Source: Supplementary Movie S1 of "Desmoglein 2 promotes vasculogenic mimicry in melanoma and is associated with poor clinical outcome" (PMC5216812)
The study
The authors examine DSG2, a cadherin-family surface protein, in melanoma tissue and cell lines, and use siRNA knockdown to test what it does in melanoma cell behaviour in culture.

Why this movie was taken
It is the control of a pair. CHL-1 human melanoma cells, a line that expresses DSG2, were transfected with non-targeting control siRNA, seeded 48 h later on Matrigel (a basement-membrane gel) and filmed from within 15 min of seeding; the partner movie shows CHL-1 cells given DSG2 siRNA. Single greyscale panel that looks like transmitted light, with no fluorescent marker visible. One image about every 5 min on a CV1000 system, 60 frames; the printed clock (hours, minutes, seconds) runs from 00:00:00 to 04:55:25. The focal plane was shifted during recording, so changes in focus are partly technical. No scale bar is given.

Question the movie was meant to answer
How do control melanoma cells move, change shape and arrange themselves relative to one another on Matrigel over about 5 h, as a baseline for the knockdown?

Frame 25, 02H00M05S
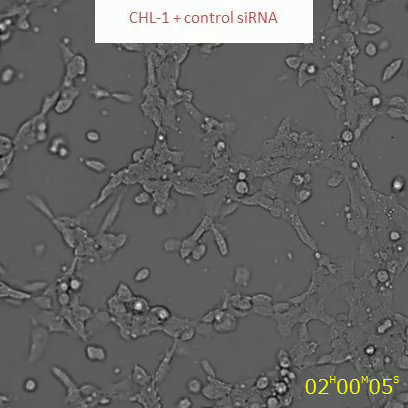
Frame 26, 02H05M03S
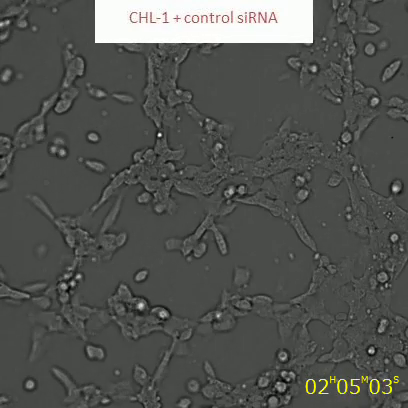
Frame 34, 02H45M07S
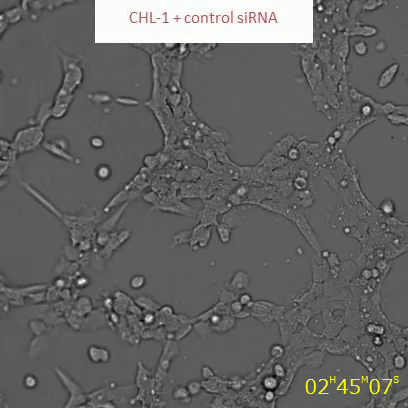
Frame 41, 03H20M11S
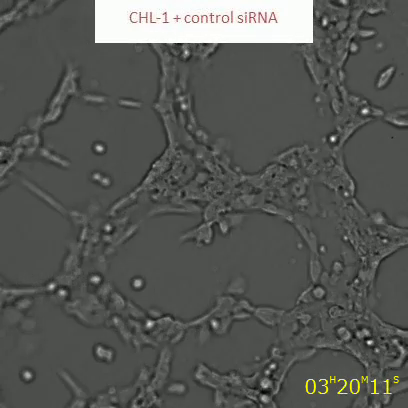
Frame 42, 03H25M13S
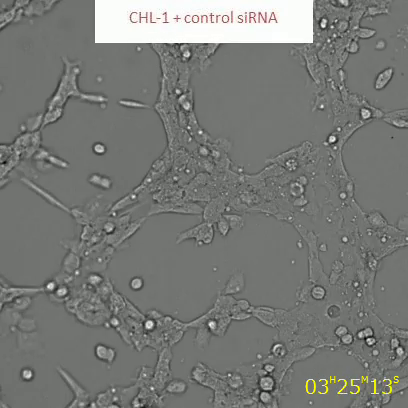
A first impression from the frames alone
The control cells pass through a broad sheet that later opens and narrows into loops. By about 2 h the right side is largely a flat sheet. From about 2 h 40 min, rounded gaps with smooth inward-curving edges enlarge along its right and lower margins, and by the end only thick cords and junctions remain. So loops form in two ways: by cells joining into chains on the left, and by a sheet pulling back on the right, rather like a film dewetting under tension. This matters for the partner movie. A knockdown that ends as a sheet could be stalled or delayed at a stage the controls also pass through, rather than following a different programme. The enlarging gaps are visible; the tension and the link to the knockdown are inference.

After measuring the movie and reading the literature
Old gaps widen beside a patchy melanoma sheet
In one movie of control melanoma cells on Matrigel, a patchy sheet on the right side narrows mainly because gaps already present at its edges widen and round up while most small gaps inside it fill in, whereas an equally dense field of DSG2-knockdown cells spreads over about four fifths of the view and only its edge gaps widen.

Tests that would show tension or cause (myosin inhibition, cutting, gel beads, replicate wells, filming beyond 5 h) could not be run. What follows is what is seen in one control and one knockdown movie of CHL-1 cells.

The first reader saw something real. Two gaps on the right margin enlarge and become round from about 2 h: one roughly doubles (about 2,370 to 5,291 px), the other grows more than five-fold (411 to 2,323 px) and levels off. The tissue between them thins from about 87 to 22 px. Segmentation settings and focus jumps hardly matter.

But this is not mainly a finished sheet tearing open. The right side is at most about two thirds covered and ends at 59%. Five of six final right-half gaps overlap space that was already free at 2 h. The sixth, a small corner gap beside the clock, does not, and may be a new opening or a gap entering the view. Inside, gaps mostly fill: six of eight small interior gaps closed and none of four large ones did. Large gaps did not all grow, though; one shrank and one hardly changed. Some strands did not narrow.

The right-side cell layer shortens in both directions, and a synthetic shrink was recovered correctly; the left side shortens little along x. This fits contraction but measures no force. Only two isolated bodies in gaps could be tracked well, too few to show that the gel moves. The same hole-widening process, with myosin dependence and co-moving matrix, is published for other cells (PMC6834294).

For the knockdown, both fields start with similar automatic counts (429 and 430). The knockdown covers 70-74% by 1:05-1:30 against about 59% in the control at 0:55-1:15, then stays near 80%, and 16 of 19 interior gaps close, including a large one. So it departs early and goes past any whole-field control stage, against a simple stall. Yet two of its right-edge gaps widen, one appearing only after about 3:35 over ground that had looked covered, so a delayed opening remains possible. It still shortens along one axis but hardly along the other. Early over-spreading fits best, and the paper itself describes spreading into irregular patches. Its figures plot endpoint tubes and 2 h migration, not gap dynamics; the supplement adds stills.

The C32 control shows no evident sheet stage, so the claim stays with this CHL-1 pair: a modest new case of a known kind.

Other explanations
A. Knockdown is a stalled or delayed control programme (about 30%, raised after the check). For: a control region is sheet-like; in knockdown a smooth-edged right gap at y120, x396 is seen at the frame edge from about 3:35-4:05 over ground that looked cell-covered at 2:35-3:00, reaching 1,271 px, and another widens from 2,410 to about 7,430 px. So edge opening does occur, perhaps late; entry from off-field is not excluded. Against: starting counts match (429 and 430, automatic), yet coverage is 70-74% at 1:05-1:30 in knockdown against about 59% at 0:55-1:15 in control, later 79-83% against 61 falling to 54%. Knockdown goes past any whole-field control stage. Filming beyond 5 h is needed and not available.
B. Knockdown lacks contraction (about 15%). Against: its right box converges along x at a printed -0.107 to -0.113/h, about -0.085/h after correcting for skipped frames. For: its y convergence is near zero, against -0.04 to -0.08/h in control.
C. Dewetting with holes nucleating in intact sheet (about 10%). For: the corner gap. Against: no interior hole opened. A shared critical size is not supported: in knockdown a 6,227 px interior gap closed to 1% while control gaps of 3,976 px or more stayed.
D. Focus or drift artefact (under 5%). Against: checks.
E. Slightly higher local density on the control right side (224 against 205 cells) may help make the sheet; compatible with the best explanation.
Not mutually exclusive.

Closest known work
Nearest: PMC6834294 (passages opened), Matrigel patterning reflects multicellular contractility. Same: subconfluent cells of several types form networks around holes that expand and merge, with co-movement of cells and matrix; the model predicts larger holes grow faster and no expansion below a critical size; blebbistatin or Y27632 slow hole growth; dense seeding keeps a monolayer. Left as new: melanoma CHL-1, closure of small interior gaps beside widening edge gaps, and the contrast with DSG2 siRNA, each in one movie.
PMC5216812 (source, passages opened): knockdown spreading reported, gap dynamics not.
PMC5026727 (passages opened): DSG2 knockdown in a human endothelial line reduces an in vitro angiogenesis assay and cell-cell adhesion and moves actin and VE-cadherin from junctions; Matrigel tubes counted at 5-6 h. Differs: endothelial, endpoint counts.
PMC7411154 (passages opened): Coronin 1B loss reduces endothelial networks; no hole dynamics in the passages read.
PMC3708925 (not opened; abstract opening): desmoglein-2 in endothelial actin assembly.

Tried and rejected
My first wording, that every enlarging gap was already cell-free, was withdrawn: the corner gap has no earlier free space. A size threshold shared by both movies was rejected. Early cell counts (204/226; 752/755) were discarded for texture-filtered 429/430, which still has some misses and false hits. Debris tracking kept 2 of 6 control bodies and 0 of 3 knockdown bodies. The first flow run crashed and was rerun with a synthetic control. Knockdown frame 30 is a segmentation outlier. Some knockdown footprints flip from covered back to free (390 px to 75%; 591 px to 79%), so closure counts depend on segmentation; the second was checked by eye and is real opening or entry at the edge. Gaps on the frame edge and under the clock are only partly measured. Searches found nothing on CHL-1 gap dynamics.

